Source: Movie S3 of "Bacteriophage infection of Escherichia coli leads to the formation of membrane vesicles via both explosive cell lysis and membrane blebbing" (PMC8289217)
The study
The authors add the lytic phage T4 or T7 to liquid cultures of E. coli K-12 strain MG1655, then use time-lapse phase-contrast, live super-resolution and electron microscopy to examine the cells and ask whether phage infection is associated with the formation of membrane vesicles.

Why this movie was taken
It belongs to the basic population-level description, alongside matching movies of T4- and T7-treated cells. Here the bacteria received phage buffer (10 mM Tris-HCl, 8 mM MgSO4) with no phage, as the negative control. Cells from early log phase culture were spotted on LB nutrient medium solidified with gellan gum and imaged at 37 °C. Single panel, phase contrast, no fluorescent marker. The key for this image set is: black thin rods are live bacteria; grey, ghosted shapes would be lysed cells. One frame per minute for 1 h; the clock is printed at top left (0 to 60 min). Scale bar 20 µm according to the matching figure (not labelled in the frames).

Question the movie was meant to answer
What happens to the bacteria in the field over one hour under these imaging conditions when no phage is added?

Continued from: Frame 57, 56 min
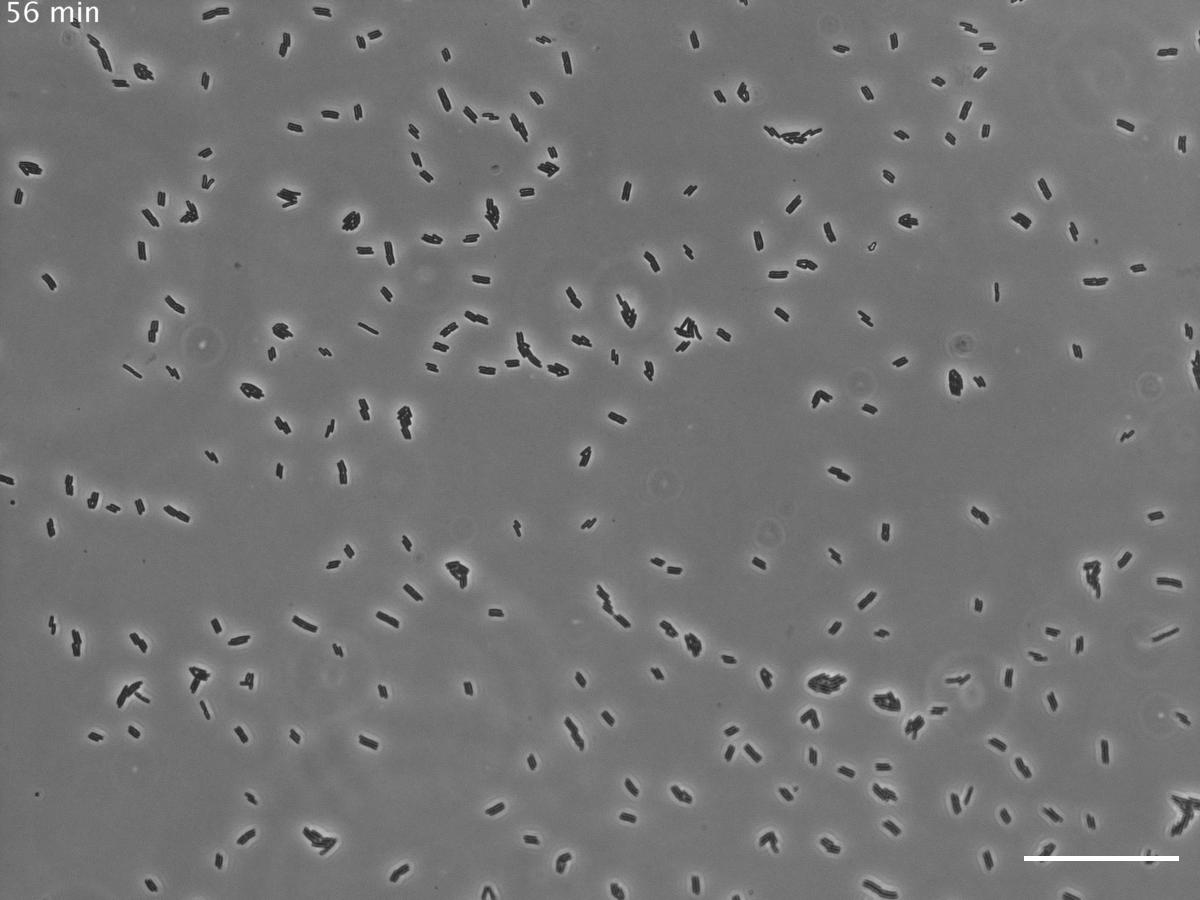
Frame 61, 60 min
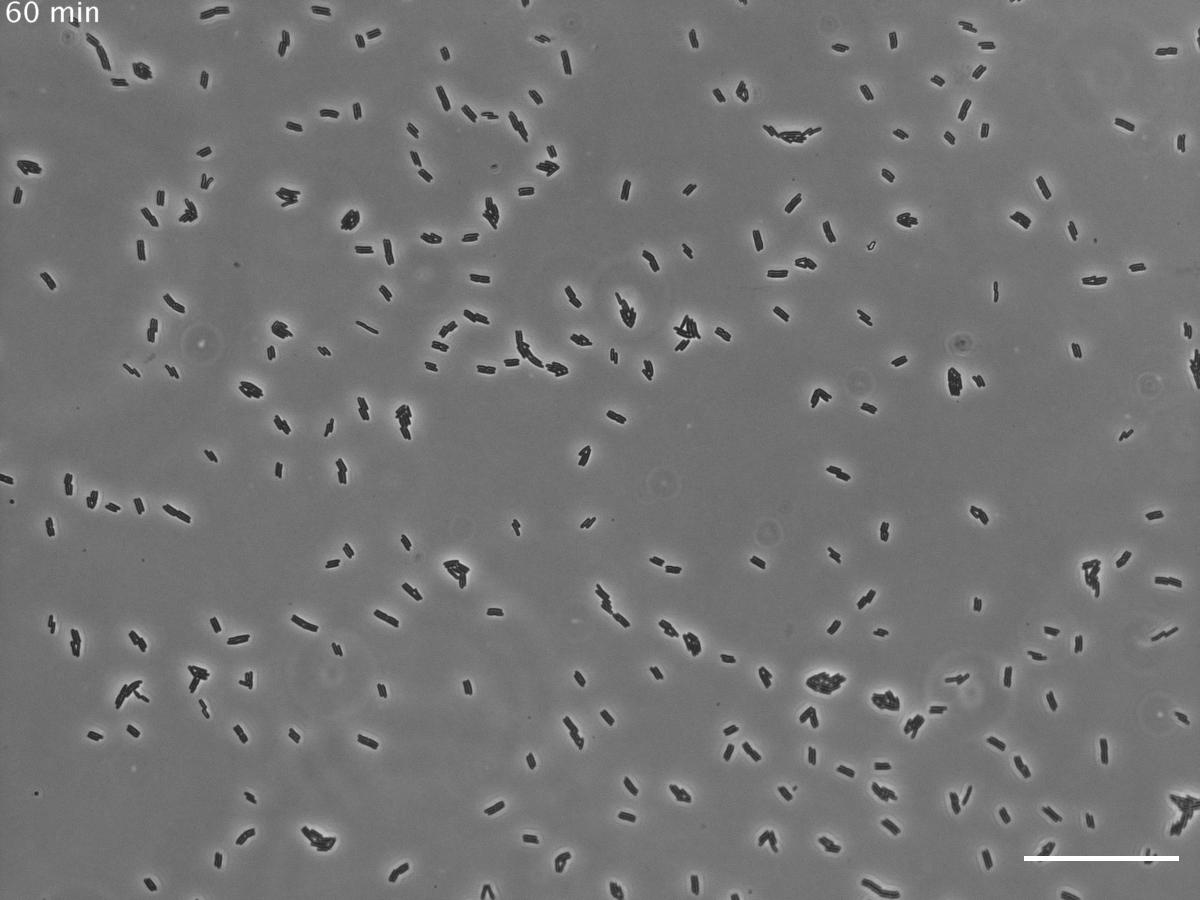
The second round of division continues in these last four minutes, and some of the slowest cells finally finish their first. Two long rods that had stayed single for almost the whole hour, one at far left and one at far right, become stepped pairs, both by about 58 min, and a third in the lower left splits at about 60 min. All three grew steadily throughout. The far-right one reached about 3.7 µm, well past the 2 to 2.6 µm at which most cells divided, so its septation really was delayed. At least three thin rods remain single; one has grown from 1.2 to about 3.2 µm without dividing, and another is pinched at midcell. Several two-cell packets on the right become notched, stepped or bowed, and one opens a small gap between its cells. This is probably daughters cutting their own septa and the new cells pushing or sliding within the packet, though most individual septa remain unresolved.

No dark rod becomes a ghost, and the cell that started pale is unchanged and has not grown. Over the hour, most founders become small microcolonies of two to about four cells, with intact envelopes and about 2.6 times the starting cell area. Mounting and buffer thus permit growth without visible lysis, so widespread ghosting in the matching phage movies could not be blamed on these conditions alone. Phase contrast at this scale cannot rule out small vesicles.

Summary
Each E. coli rod lengthens by inserting new side-wall material, then builds a septum at midcell and splits; an intact envelope keeps its dense cytoplasm dark. Growth begins at once and stays close to exponential: total cell area rises by about a seventh by 8 min, nearly half by 24 min and about 2.6-fold by 60 min, a doubling time of 40 to 45 min. That is slower than the 20 to 30 min usual in rich liquid medium. By 16 min about twenty rods had divided, the longest ones first. Nearly half of the founders had divided by 24 min, about two thirds by 32 min and more than four fifths by 40 min, so number and mass rose together. Sisters slipped alongside each other and grew into two-cell packets. From about 48 min some packets became notched or kinked, probably from second divisions. The last first divisions came at about 58 to 60 min, leaving most founders as groups of two to about four cells.

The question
Without phage, the bacteria stay intact, elongate and divide for an hour, turning scattered rods into small microcolonies. The movie answers this clearly at population level. The frames at 0, 16, 32, 48 and 60 min show single rods becoming pairs and then fuller groups, and no dark rod turned into a grey ghost. In two companion movies, presumably the phage-treated ones, most rods lose their dark contrast within the hour, so such ghosting would have been seen here. One pale cell was present from the start, stayed pale and never grew, so imaging did not cause it. Second divisions are answered only partly, because most septa inside packets are unresolved. Vesicles or slight membrane damage are not tested, since phase contrast at this scale could miss them.

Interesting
1. Sisters offset within about a minute of separating, sometimes shortening the pair; full side-by-side overlap then takes 10 to 20 min or more, while the pair's span stays nearly fixed and both cells lengthen. The first step may release tension stored between anchored poles, and growth probably does much of the rest. The sliding is clear, its cause a guess. On LB agar the same alignment is common and falls sharply without the lipoprotein Lpp (PMC2818839), and adhesion at the old poles puts sisters under tension (PMC5856753). Test by imaging an lpp mutant on this gellan gum, at one frame per second around septation.

2. Late dividers started short: rods splitting at 8 to 16 min began at about 2.1 µm, those splitting after 40 min at about 1.3 µm, yet most split at 2 to 2.6 µm. Timing therefore mostly reflects size at mounting, as size-control models such as the adder predict (PMC5895768). Good confidence, except for rods such as the far-right one, which grew past 3 µm first and was delayed. Test by tracking birth length, added length and division time over full cycles.

3. Growth ran at about half the expected speed from the first minutes, with no clear lag or recovery. Moderate to good confidence for the rate, none for the cause; oxygen supply, pad temperature, light dose or the gel could contribute. Test by measuring single-cell elongation while varying pad temperature, illumination and aeration, against the same culture in liquid.

